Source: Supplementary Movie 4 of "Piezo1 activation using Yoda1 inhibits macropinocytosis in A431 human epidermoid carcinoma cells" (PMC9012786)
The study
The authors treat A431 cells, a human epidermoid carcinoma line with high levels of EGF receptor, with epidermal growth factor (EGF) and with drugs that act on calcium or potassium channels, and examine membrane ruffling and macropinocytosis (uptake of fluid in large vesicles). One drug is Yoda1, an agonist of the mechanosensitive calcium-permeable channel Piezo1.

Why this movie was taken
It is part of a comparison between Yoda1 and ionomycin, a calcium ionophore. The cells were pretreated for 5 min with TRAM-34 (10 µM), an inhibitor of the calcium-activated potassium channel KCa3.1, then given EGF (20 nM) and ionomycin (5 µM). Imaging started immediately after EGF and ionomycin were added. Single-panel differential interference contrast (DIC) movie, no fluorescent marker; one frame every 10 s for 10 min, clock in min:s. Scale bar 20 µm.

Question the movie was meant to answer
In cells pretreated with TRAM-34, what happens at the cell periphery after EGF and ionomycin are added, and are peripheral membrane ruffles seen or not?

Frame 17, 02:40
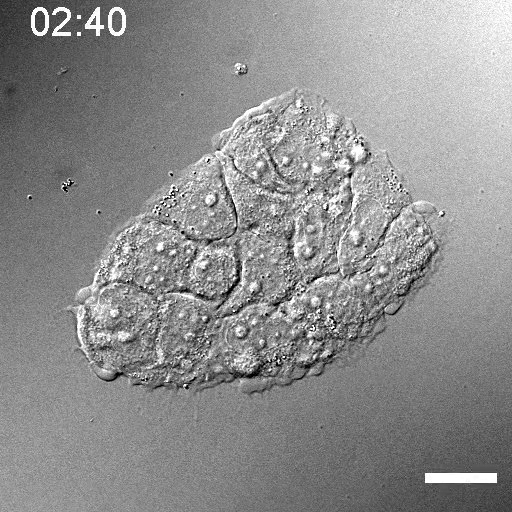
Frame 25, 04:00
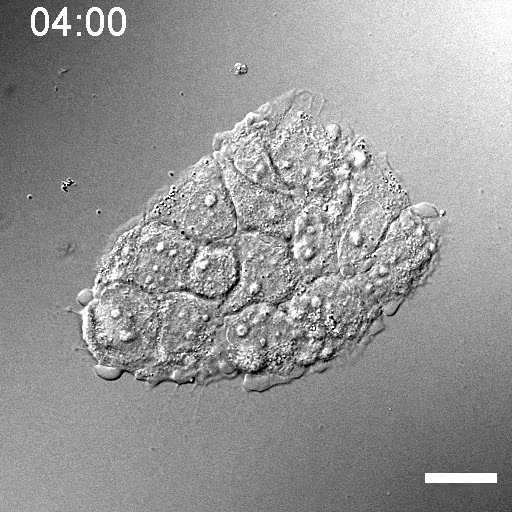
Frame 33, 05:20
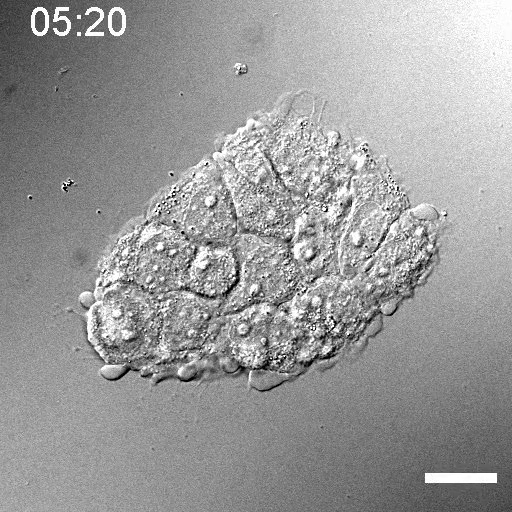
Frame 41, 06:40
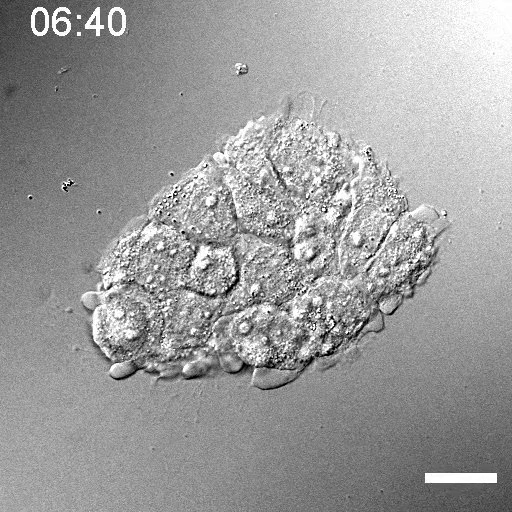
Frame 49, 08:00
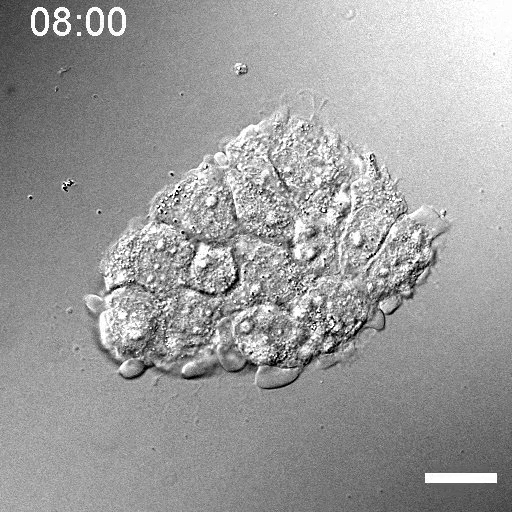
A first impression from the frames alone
Clear lobes arise repeatedly where cell-cell junctions meet the free edge. Seen: at least four persistent clear lobes or knob groups sit at or very near the outer end of a cell-cell boundary. These are the left junction lobe, the right-tip lobe (both by about 02:00), the knobs between the top and upper-left cells, and the lobe continuous with the contact bulge on the lower margin. Known: junction ends concentrate actomyosin tension, and blebs start where the membrane-cortex link is weak. Inference: calcium-driven contraction may tear or unload the cortex first at these ends, so island architecture would choose the bleb sites. The corner lobe, the broad lower flap and some lower-right lobes do not clearly fit, and chance placement has not been tested.

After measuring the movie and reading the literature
Clear lobes show no proven preference for junctions
In one drug-treated cell island, 6 of 17 clear lobes at the rim sat within 4 micrometres of a clearly visible cell-cell border end, which is not reliably more than the 3.3 expected by chance, and a modest preference could be missed.

Tests that could not be run, or went against the claim, come first. There is only one ionomycin movie, so neither repetition nor the separate effects of TRAM-34 and EGF can be tested, and no label shows actin, myosin or adhesion. The one placement test that could be run does not support the claim.

When an island of A431 cells received ionomycin and EGF after TRAM-34, it drew inward and clear, granule-free lobes appeared on its rim. The first reader saw several where a border between two cells reaches the free edge and proposed that junction ends choose the sites. The four named places do carry lobes, at roughly the stated times. The three other movies show none, but lack ionomycin.

Counted over the whole rim, 6 of 17 lobes start within 4 um of one of 7 clear junction ends, against 3.3 expected (p about 0.1), and their mean distance is no shorter than random, 17.1 against 14.3 um. Four of seven ends have such a lobe, against 2.65 expected (p=0.23); three have none. The final frame gives no closer association. Results on the other side: rotating the pattern gives p=0.04-0.06 for the short-range excess, and leaving out the lower-right row, where borders are hard to see, gives p=0.004 for mean distance. Counting the upper notch once removes the excess (p=0.33). The test would almost always have caught a rule placing half the lobes, but catches one placing a fifth only 39% of the time. A strong rule is unlikely here; a weak one is open.

How lobes form also bears on the proposed tearing. I tried to track the outer edge at 13 lobe sites and got a trustworthy trace at 7. At 5, including the tip, the edge moved no more than about 1.2 um, and never outward overall, between 1:30 and 9:40. The same tracker saw ruffles advance 3-5 um in movies 1 and 3. This suggests that at those five sites thin edge was left behind as cytoplasm withdrew. It is not universal: the corner swelled by 1.2 um, a notch knob moved about 1.1 um outward, the lower bulge looks newly swollen, and one lobe-free edge also stayed still. Why the cytoplasm withdrew is untested.

Bleb placement by concave shape is the nearest known result (PMC5532237). The source paper reports absent ruffles and, in the text read, no lobes; its Fig. S8B of this experiment could not be opened. The junction claim is best treated as an unproven pattern from one island.

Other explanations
1. Junction ends seed lobes by tearing or unloading the cortex. For: 4 named sites start within 4 um; p=0.004 without lower-right lobes. Against: full counts above, 3 of 7 ends empty, outer edge not advancing at the tip. Mechanism wholly untested. About 20% for some weak real preference, under 10% for the tearing mechanism.
2. Concave margin favours blebs. For: left junction and upper notch are concave. Against: tip and corner are convex. Curvature not measured. About 15% as a contributor.
3. Retained thin edge becomes a clear lobe. For: 5 of 7 reliably tracked sites hold a near-stationary edge; thin veils seen early at left, tip and flap. Against: corner swells 1.2 um; first tracker puts the notch knob 1.1 um outward between 1:30 and 3:00; knob and lower bulge look newly swollen; 6 of 13 sites unmeasured. A stationary edge is not specific: one lobe-free edge also stayed (-0.3 um), while two others retreated (-4.7 and -3.1 um, the last with a tracker jump). About 50% for those 5 sites.
4. Artefact. Against: structures persist and grow while debris stays fixed. Under 3%.

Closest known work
Nearest: PMC5532237 (opened), Dictyostelium blebs form preferentially at concave membrane. Same: local shape biases bleb site. Differs: single migrating amoebae, no junctions, no ionophore.
PMC9337749 (opened): review of bleb positioning by cortex rupture, weak linkers, contractility, curvature; calcium and E-cadherin discussed. Differs: migrating cells.
PMC7588466 (opened): E-cadherin and bleb polarity in zebrafish germ cells. Differs: single cells.
PMC4111512 (opened): PI(4,5)P2 cleavage, cytoskeletal collapse, rounding and blebs. Differs: bacterial phospholipase; no site mapping in the passages read.
PMC3918691 (opened): ionomycin disrupts actin and releases microparticles in lymphoma cells; less when calcium-activated potassium current is impaired. Differs: suspension cells, small particles.
PMC7817837, PMC13083957 (search abstracts only): calcium in expanding blebs.
Left as new: no established junction rule. Only a description from one island of clear zones at 5 sites with near-stationary edges. My searches found no paper on ionophore lobes at junction ends, but covered only open titles and abstracts.

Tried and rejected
Automatic margin segmentation ran outside the edge and caught debris; margins, lobes and junction ends were placed by hand by one unblinded observer. The first edge tracker jumped (tip and flap early, low1, both movie 1 controls), giving apparent outward moves of 3.8 um (tip), 2.4 (flap), 7.7 (low1) and 2.5 (notch). The second tracker removed the tip and flap jumps but left false excursions at left (+2.5), notch (+2.1) and LR408 (+3.9), so those sites are not used; LR335 switches edges, and a brief 1.2 um excursion at LR393 is a tracker glitch. Frame averaging left contacts J8 and J9 uncertain. Lobes in one island are not independent, and the p values are not corrected for many tests.
Needed but impossible here: ionomycin without TRAM-34 or EGF, more islands, single cells, E-cadherin blockade, actin/myosin/membrane markers.

